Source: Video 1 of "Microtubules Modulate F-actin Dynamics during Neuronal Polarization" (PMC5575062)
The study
The authors film cultured rodent neurons during early polarization, when one of several neurites becomes the axon, and ask how microtubules and filamentous actin (F-actin) relate to each other in growth cones, and what Drebrin, a protein that binds F-actin and the microtubule plus-end protein EB3, does there.

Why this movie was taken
It compares growth cones with and without overexpressed Drebrin. Rat hippocampal neurons were transfected before plating and filmed about 24 h later (stage 2 to early stage 3). Two panels, labelled in the frames: left, a growth cone with Drebrin-YFP (green) and EB3-mCherry (red); right, a growth cone with Lifeact-GFP (green, labels F-actin) and EB3-mCherry (red). EB3 marks the plus-ends of growing microtubules, seen as moving spots (comets). Green therefore reports a different protein in each panel. Epifluorescence, 60x objective, one image every 2 s for 5 min (151 frames). No scale bar or clock is visible in the frames supplied.

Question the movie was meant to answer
Where in the growth cone do EB3 comets travel in each of the two conditions?

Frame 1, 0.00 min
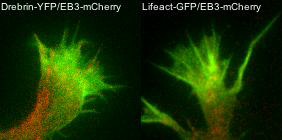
A growth cone, the motile tip of a neurite, divides its work between two polymers. In its periphery, F-actin forms filopodial bundles and the thin veils between them; from other work, this actin polymerises at the edge and flows rearward. Microtubules come up the shaft into the central domain, and the few that enter the periphery often follow filopodial bundles. Actin flow and actomyosin arcs tend to hold most of them back. Drebrin binds F-actin and EB3, so extra Drebrin might help growing plus-ends cross into the actin-rich zone; the movie tests this by comparing where EB3 comets go.

Both growth cones are spread and bear filopodia. In the overexpressing cell, Drebrin is enriched across the distal growth cone and reaches into filopodia. EB3 is densest along one side of the shaft, but streaks already lie among the filopodial bases, suggesting plus-ends near the edge. In the comparison cell, Lifeact resolves straight bundles, a fan of veil and a dense central actin bundle, while EB3 is mostly in the shaft and neck, with a patch at the foot of that bundle. One frame cannot show growth or direction, and diffuse EB3 in the thick shaft adds signal there, so comet paths remain to be seen.

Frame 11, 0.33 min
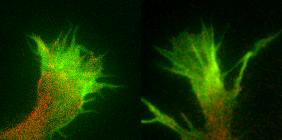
Growing microtubule ends already climb a protrusion of the Drebrin-overexpressing cone. EB3 lines its corner protrusion from the start, and the front of that signal moves outward to lie well along the protrusion by 0.33 min as its outer end bends. Another EB3 streak recurs at the base of a neighbouring front filopodium between 0.10 and 0.27 min. That suggests plus-ends growing along Drebrin-rich actin, though several comets may overlap.

In the comparison cone, actin is rebuilt within 20 s. Lifeact shows the side filopodium joining the dense central bundle, which now lies along the cone's flank, and the veil's front becomes rounder. The long side process kinks, and from about 0.23 min its bend sends out a thin filopodium that reaches close to the cone body by 0.33 min, probably by tip polymerisation, though a fibre swinging into focus could look similar. EB3 is strongest in the neck, but some advances into the base of the central bundle, faint spots lie in the veil, and a streak enters a thin Lifeact-poor protrusion beside the shaft. Entry is therefore limited rather than absent.

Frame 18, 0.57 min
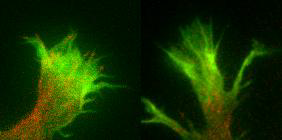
Growing microtubule ends now travel well into the filopodia of the Drebrin-overexpressing growth cone. One EB3 streak enters the base of a front filopodium around 0.37 min and advances almost to its tip by 0.57 min. EB3 also lines the bent corner filopodium, and shorter streaks sit at the far edge of the veil. This ordered outward movement strengthens the earlier hint. Drebrin probably helps by linking EB3-bearing ends to filopodial actin, though the movie does not show that coupling directly.

The comparison cone mainly rearranges its actin. From 0.47 min, Lifeact concentrates on the flank opposite the central bundle, where outer filopodia converge into a second dense bundle and the veil narrows, probably through bundle zippering and contraction. The thin filopodium from the side process has withdrawn or left focus, and that process's outer end folds. EB3 stays mostly in the neck, but a faint signal creeps outward along the central bundle and reaches its outer part by about 0.50-0.53 min, short of the filopodial tips.

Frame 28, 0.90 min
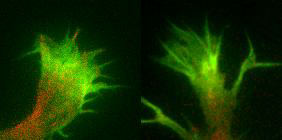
Growing plus-ends keep occupying actin-rich protrusions in the Drebrin-overexpressing growth cone. EB3 remains along the outer part of the front filopodium throughout these 20 s, so growth there probably slows near the tip, or new comets replace old ones; the noise does not separate these. EB3 also follows the corner protrusion to its point while its side filopodium swings back along the flank, and streaks enter neighbouring filopodial bases around 0.63-0.73 min.

In the comparison cone, the converged flank bundle loosens and its filopodia splay, reopening the veil by 0.90 min, so that bundling was reversible. Meanwhile Lifeact condenses at the base of the central filopodia, probably through actomyosin contraction and bundle merging. The side process's apparent fold resolves into two filopodia with a small veil between them, while a short filopodium near its base disappears between 0.67 and 0.73 min. EB3 still gathers mainly in the neck, with only faint signal beyond the dense actin and no clear outward path.

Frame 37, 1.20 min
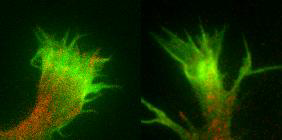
Microtubule growth shifts between filopodia in the Drebrin-overexpressing cone. The front filopodium holds EB3 near its tip until about 1.07 min, then loses it by 1.20 min. Its plus-end probably paused or began shrinking, since EB3 leaves ends that stop growing. The corner protrusion also loses most of its EB3 while its side filopodium curls into a loop. Meanwhile streaks strengthen in neighbouring flank filopodia from 1.00 min and remain among them at 1.20 min, so filopodial entry recurs but each occupancy is temporary.

The comparison cone narrows its fan. The lowest flank filopodium extends by 1.00 min, then draws back into a curved bundle, while the veil recedes and exposes a filopodium at the front. Lifeact broadens at the fan's base, probably through actin retraction and contraction. EB3 is brightest behind it, but one signal advances from the neck into the dense actin between about 0.95 and 1.20 min. A clearer run enters the Lifeact-poor protrusion beside the shaft at about 0.97 min and reaches its outer end by 1.20 min. Plus-ends here can therefore travel the whole of a narrow protrusion, while in the fan they stop at or inside the dense actin.

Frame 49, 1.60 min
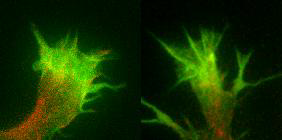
Plus-ends again reach filopodial tips in the Drebrin-overexpressing cone. In the flank filopodia, the EB3 cluster present at 1.20 min condenses into a streak by 1.40 min and moves outward, occupying the outer end of one filopodium at 1.53-1.60 min. This looks like sustained growth along a Drebrin-bearing bundle, though successive comets could contribute. The corner protrusion straightens and lengthens while its looped side filopodium shrinks into a knot; EB3 appears near its point at 1.53 min but is gone by 1.60 min, too brief to trace a path.

The comparison cone disperses its dense basal actin. From 1.40 min Lifeact spreads into separate bundles and ends up concentrated along a central filopodium, probably as contraction relaxes and bundles reorganise. A flank filopodium emerges by 1.60 min, and the side process's tip opens into a fork. EB3 streaks keep leaving the neck and advance to the actin's foot, with weaker signal along the central bundle but none followed to a tip. A second plus-end enters the Lifeact-poor protrusion beside the shaft at about 1.47 min and moves partway along it by 1.60 min. Thinning of the basal actin is thus not followed by a sudden invasion of the fan.

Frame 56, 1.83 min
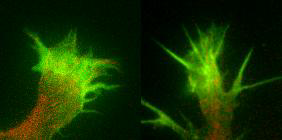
Growing plus-ends advance farther into the comparison cone's fan. An EB3 signal at the foot of the actin moves outward from about 1.65 min and lies well inside it by 1.80-1.83 min, where faint streaks run between the central Lifeact bundles. Some microtubules probably grow through gaps between bundles, though none is followed to the edge. EB3 also enters the base of the side process at 1.67 min and is still there at 1.83 min, slightly farther out along its upper filopodium. Meanwhile, the new flank filopodium collapses into a ruffled veil that condenses into a dense edge by 1.83 min, and the side process's fork closes into one straight filopodium, probably by zippering or retraction of a branch.

In the Drebrin-overexpressing cone, EB3 stays along the outer flank filopodium, lengthening into a streak by 1.73-1.77 min, which suggests continued growth or successive comets on the same bundle. A second EB3 streak leaves the shaft's flank around 1.67-1.73 min and heads for the filopodia just behind. The corner protrusion bends outward with only intermittent EB3.

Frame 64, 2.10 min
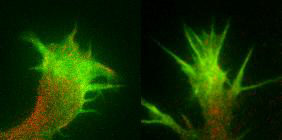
Growing plus-ends reach deeper into the comparison cone. An EB3 patch at the foot of its actin at 1.97-2.00 min lies progressively farther inside by 2.10 min, while weaker EB3 ahead of it moves close to the front between filopodia at 2.07-2.10 min. The two are well separated, so they are probably different plus-ends using gaps between bundles. EB3 also returns to the Lifeact-poor protrusion beside the shaft and gathers at the base of the side process by 2.07-2.10 min. Meanwhile the dense flank edge and veil thin, leaving filopodia more distinct. One filopodium gains a small veil at its base, and a short protrusion emerges on the flank facing the side process, probably through local actin assembly.

In the Drebrin-overexpressing cone, EB3 concentrates near the outer flank filopodium's tip as the filopodium bends rearward, so a plus-end probably keeps growing or is replaced there. EB3 lines the corner protrusion's tip until about 2.00 min, then disappears, while streaks enter the front filopodium by 2.07-2.10 min. Filopodial occupancy thus shifts again but stays more prominent than in the comparison cone.

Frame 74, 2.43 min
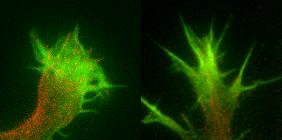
A plus-end now grows into the side process of the comparison cone, the clearest filopodial entry there so far. EB3 sits at the process's base at 2.13 min, crosses the fork by about 2.27 min and moves up its straight upper filopodium by 2.40-2.43 min; another streak appears on the lateral branch at 2.33-2.37 min. This filopodium is rich in Lifeact, so dense actin alone does not bar entry. In the fan, Lifeact gathers into one dense central bundle as the neighbouring filopodium thins, probably through bundle merging. An EB3 patch lies between the bundles at 2.27 and 2.37 min but enters no fan filopodium.

Plus-ends in the Drebrin-overexpressing cone keep tracking filopodia even as those filopodia bend. The outer flank filopodium swings rearward with EB3 along its outer part, and by 2.27 min its end meets the straight filopodium behind it. Drebrin then concentrates where they meet, while EB3 there fades by 2.43 min, so the bundles probably cross or zipper together and the plus-end stops growing. EB3 advances to near the front filopodium's tip by 2.27 min, then mostly leaves it. The corner protrusion straightens forward by 2.33 min with only faint, passing EB3.

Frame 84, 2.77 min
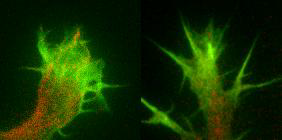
Microtubule growth returns to the front filopodium of the Drebrin-overexpressing cone, this time as a clear outward run. An EB3 streak lies near its base at 2.53 min, moves along the shaft by 2.60-2.67 min and reaches the tip region by 2.70-2.77 min. A second streak in the veil behind it follows toward the same filopodium, so successive plus-ends probably use one Drebrin-bearing bundle. On the flank, EB3 lines a short filopodium until about 2.53 min, then fades as a Drebrin-rich veil spreads there. A rearward filopodium lengthens from the bundle junction without clear EB3.

In the comparison cone, the plus-end in the side process's upper filopodium reaches about halfway along it by 2.57 min, then fades, so it probably stops growing there; EB3 shows farther out on the lateral branch at 2.53-2.57 min. The fan disperses its broad basal actin, leaving a shorter, narrower dense bundle, while a thin veil fills between the front filopodia, probably through bundle disassembly and new edge assembly. Faint EB3 moves outward over the dense bundle and lies ahead of it near the front by 2.77 min, so a plus-end probably does cross the fan, though it enters no filopodium.

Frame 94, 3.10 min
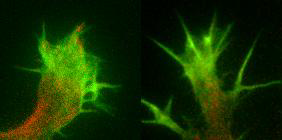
Two growing plus-ends converge on the front of the Drebrin-overexpressing cone. From about 2.83 min an EB3 streak travels up its flank edge and reaches the front filopodium's base by 3.10 min, while EB3 persists near that filopodium's tip. A second streak starts at the shaft-veil boundary and climbs to the base of the corner protrusion. These outward paths through Drebrin-rich territory are among the clearest so far, consistent with growth guided along actin. Meanwhile the flank veil narrows and the corner protrusion's outer part thins to a single filopodium, so entry continues during local retraction.

In the comparison cone, the dense bundle fades while a compact Lifeact spot forms nearer the front from 2.93 min, probably through new assembly or local folding, and the front filopodium lengthens. A short flank filopodium at 2.93 min is followed by a veil spreading between neighbouring bundles. The separate forked neurite beside the shaft, not the cone itself, sprouts a new filopodium by 3.00 min. EB3 brightens where the neck meets the side process at 2.90-2.97 min, and a streak that leaves the neck at 3.00 min moves only to the actin's foot by 3.03-3.10 min, again showing limited advance in the fan.

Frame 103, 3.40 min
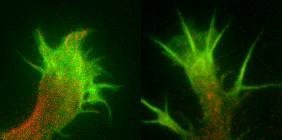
A plus-end runs nearly the length of the corner protrusion in the Drebrin-overexpressing cone. The EB3 streak at its base at 3.10 min lies along the protrusion by 3.20 min, approaches the tip by 3.27-3.30 min, then disappears by 3.40 min, so growth probably stops there. The front protrusion widens and bends outward while EB3 at its flank-side base merges into signal lining its outer part, consistent with further entry. The flank veil frays into short filopodia, and a rearward filopodium lengthens and curves without clear EB3.

In the comparison cone, the compact Lifeact spot dims as it drifts rearward between 3.13 and 3.27 min, which suggests retrograde flow with disassembly. A thin veil then expands between side and front filopodia, probably because edge assembly outpaces that flow. An EB3 patch occupies the veil beside the side filopodium's base at 3.27-3.33 min but vanishes by 3.40 min without entering the filopodium. Most EB3 remains in the neck.

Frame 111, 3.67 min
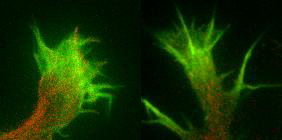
The front protrusion of the Drebrin-overexpressing cone splits in two, and EB3 stays mainly with one branch. At 3.40 min it is a single outward-bent protrusion lined with EB3. By 3.50 min a forward point and an outward filopodium separate, and from 3.53 min EB3 concentrates at the forward tip, with a second streak along the flank edge below it. The persistent tip signal suggests continued growth or replacement by following plus-ends. A microtubule may stabilise or push this branch, but actin splaying apart could produce the same shape. The filopodium behind the corner protrusion swings forward, while the curved rear filopodium kinks sharply.

In the comparison cone, the neck's bright EB3 spot fades after 3.43 min, but a weaker signal moves forward from the actin's foot and is inside the dense actin by 3.67 min. Brief EB3 spots also appear in the veil beside the side filopodium and within the side process at 3.60 min. Lifeact condenses at the central filopodium's base by 3.63 min, probably through contraction or bundle merging. Meanwhile the side filopodium splays and short filopodia appear along the veil's front, so edge assembly continues with only faint EB3 there.

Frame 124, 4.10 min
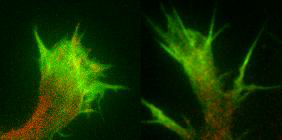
Growing plus-ends spread over several routes in the Drebrin-overexpressing cone. EB3 holds at the front filopodium's tip until about 3.73 min, then weakens there, so that end probably stops growing. Meanwhile an EB3 streak leaves the flank edge at about 3.73 min and moves outward, meeting the outward branch at 3.83-3.87 min as that branch swings rearward across its path. The spot then stays with the junction of branch and flank filopodia to 4.10 min, so this plus-end probably entered from the flank rather than from the splitting protrusion. From 3.97 min, streaks also enter the veil between front and corner protrusions as its notch fills into a dome; edge assembly probably drives that filling, and the plus-ends may simply follow. EB3 strengthens again at the front filopodium's base by 4.10 min.

In the comparison cone, the dense actin at the central filopodium's base disperses by 3.80 min. The front veil recedes to a notch by 3.97 min, then regrows as a rounded lobe, while two neighbouring filopodia join at their bases, probably by zippering. A flank filopodium appears around 3.87 min and is gone by 4.10 min. EB3 patches reach the actin's foot at 3.87 and 4.03 min, without a traceable run into filopodia.

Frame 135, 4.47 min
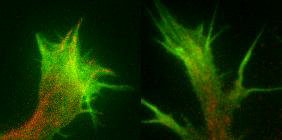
Growing plus-ends lead into a newly exposed filopodium in the Drebrin-overexpressing cone. EB3 streaks inside the dome at 4.10 min reach its edge by 4.23-4.27 min. There a filopodium emerges beside the front one by 4.33 min and lengthens with EB3 along it by 4.47 min, while the dome recedes to a concave veil. Microtubule entry and protrusion therefore coincide here; the microtubule may stabilise or push the filopodium, but veil retraction could also expose an existing bundle. On the flank, an EB3 spot at a filopodium's base moves along it by 4.23-4.27 min, weakens by 4.40 min and sharpens again by 4.47 min, probably a second plus-end. A fainter signal at the corner protrusion's base advances into its lower part by about 4.37 min, then fades.

In the comparison cone, the front lobe collapses, leaving a short filopodium, and Lifeact condenses at a flank filopodium's base, probably through contraction. EB3 leaves the actin's foot and advances steadily up the cone's centre through the whole interval, lying well inside the fan by 4.47 min. That is one of the clearest inward runs so far in this fan, though it may combine successive plus-ends and still enters no filopodium.

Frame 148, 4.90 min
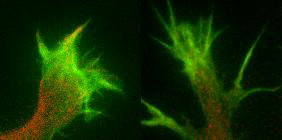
Plus-end growth in the Drebrin-overexpressing cone converges on a single protrusion as its actin bundles merge. The front filopodium and its new neighbour, both carrying EB3, close together by 4.60 min and form one thick protrusion by 4.67 min, probably by zippering. EB3 then advances along it to near the tip by 4.83-4.90 min as it bends outward and the veil beside it deepens into a notch, so the new filopodium did not persist separately. On the flank, EB3 nears one filopodium's end by 4.53 min, then breaks up as that filopodium folds toward its neighbour, leaving a Drebrin-rich spike.

In the comparison cone, the dense Lifeact spot shifts rearward until 4.83 min, then disperses, consistent with retrograde flow and disassembly, while the front veil regrows into a rounded lobe. EB3 moves the other way, from the actin's foot at 4.53 min past that spot by 4.67 min and deeper by 4.83 min. This continues the inward advance already under way, and growth against the direction of actin movement argues that it is not simply carried by the actin. It still enters no fan filopodium, so entry is restricted rather than blocked.

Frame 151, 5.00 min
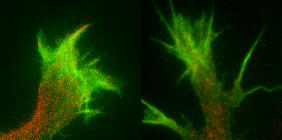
The plus-end in the Drebrin-overexpressing cone finishes its run: EB3 advances steadily from below the tip of the merged front protrusion at 4.90 min to its very end by 5.00 min, so growth continued along the zippered, Drebrin-bearing bundle. Weaker EB3 also lines the flank spike, without a clear path.

In the comparison cone, a new filopodium sprouts from the flank near the neck by 4.93 min and lengthens, probably by tip polymerisation, and the front lobe splits into two clusters of bundles with a notch between. EB3 fills the actin's foot at 4.93-4.97 min and appears between central bundles at 5.00 min, again inside the fan but not followed to a filopodial tip.

Over five minutes, plus-ends repeatedly ran to filopodial tips with extra Drebrin. In the comparison they advanced repeatedly into the fan but not to its filopodial tips, although they did run along a thin Lifeact-poor protrusion and halfway up the side process. This fits Drebrin promoting entry along actin, but with one cone each, different shapes and dimmer EB3 in the comparison, it does not prove it.

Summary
A growth cone extends F-actin filopodia and veils at its edge, while microtubules grow up from the shaft and must cross that actin to reach the edge. In the Drebrin-overexpressing cone, growing plus-ends repeatedly entered filopodia. EB3 ran up the corner protrusion in the first minute, ran almost to the front filopodium's tip by 0.57 min and left it by 1.20 min. It occupied a flank filopodium around 1.53-2.10 min, returned to the front by 2.77 min and ran along the corner protrusion again at 3.10-3.30 min. At 4.60-4.67 min two EB3-bearing filopodia merged, and EB3 reached the shared tip by 5.00 min. Most occupancies were temporary, probably because growth paused or ended.

In the comparison cone, Lifeact showed bundles condensing (1.20, 2.43 min), dispersing (1.60, 2.77 min) and re-forming, probably through contraction, zippering, disassembly and new assembly. EB3 was brightest in the neck, but weak signals advanced into the fan from the first minute onward (for example 0.95-1.20, 1.90-2.15, 2.45-2.80 and 4.00-4.83 min). EB3 also ran along a thin Lifeact-poor protrusion at 0.97-1.20 min and about halfway up the side process at 2.13-2.57 min.

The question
With extra Drebrin, EB3 comets travel through the actin-rich periphery and along filopodia to or near their tips (0.37-0.57, 2.53-2.77, 3.10-3.30 and 4.83-5.00 min). In the Lifeact cone they travel mostly in the neck and central domain and at times between bundles of the fan, with no traceable run to the tip of a fan filopodium; their longest protrusion runs are in the thin protrusion and the side process. This fits Drebrin coupling EB3-bearing ends to filopodial F-actin, as other work reports (PMC5537610). The movie answers where comets went in these two cones, but only partly. EB3 in the comparison shaft is about 40% dimmer, so weak comets there are easier to miss; diffuse EB3 hides others, and the cones differ in shape. The left panel lacks a general F-actin label. One cone per condition cannot establish that Drebrin causes the difference, and Lifeact itself could affect actin.

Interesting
First, EB3 entry and filopodium emergence coincided at 4.23-4.47 min, and EB3 stayed with one branch of a splitting protrusion around 3.53 min. Plus-ends may stabilise or push protrusions, although veil retraction could expose existing bundles. Confidence is low to moderate. Measuring event order with separate F-actin and microtubule labels, then applying low-dose nocodazole, would test this.

Second, actin and plus-ends move in opposite directions. During the first three minutes, Lifeact texture in the fan and Drebrin texture at the left cone's front tend to move rearward, consistent with retrograde flow, while distinct EB3 tracks move outward. Both cones thus seem to have flow, so a difference in how plus-ends couple to actin, rather than absence of flow, may explain how far comets get. Thinning of the comparison cone's dense actin (1.40-1.60 min) also brought no sudden invasion. Confidence is moderate. Actin speckle tracking with comet tracking and myosin II inhibition would help.

Third, in the comparison cone plus-ends entered narrow protrusions more readily than fan filopodia. They entered the Lifeact-poor protrusion repeatedly (0.97-1.20, 1.47-1.63 and around 2.10 min) and also the Lifeact-rich side process (1.67-1.93, 2.13-2.57 min), so sparse actin is not required. Protrusion geometry, flow speed or lack of an actin mass at the base could matter. Confidence is moderate for the runs, low for the cause. Higher-resolution imaging and local actin depolymerisation could test it.

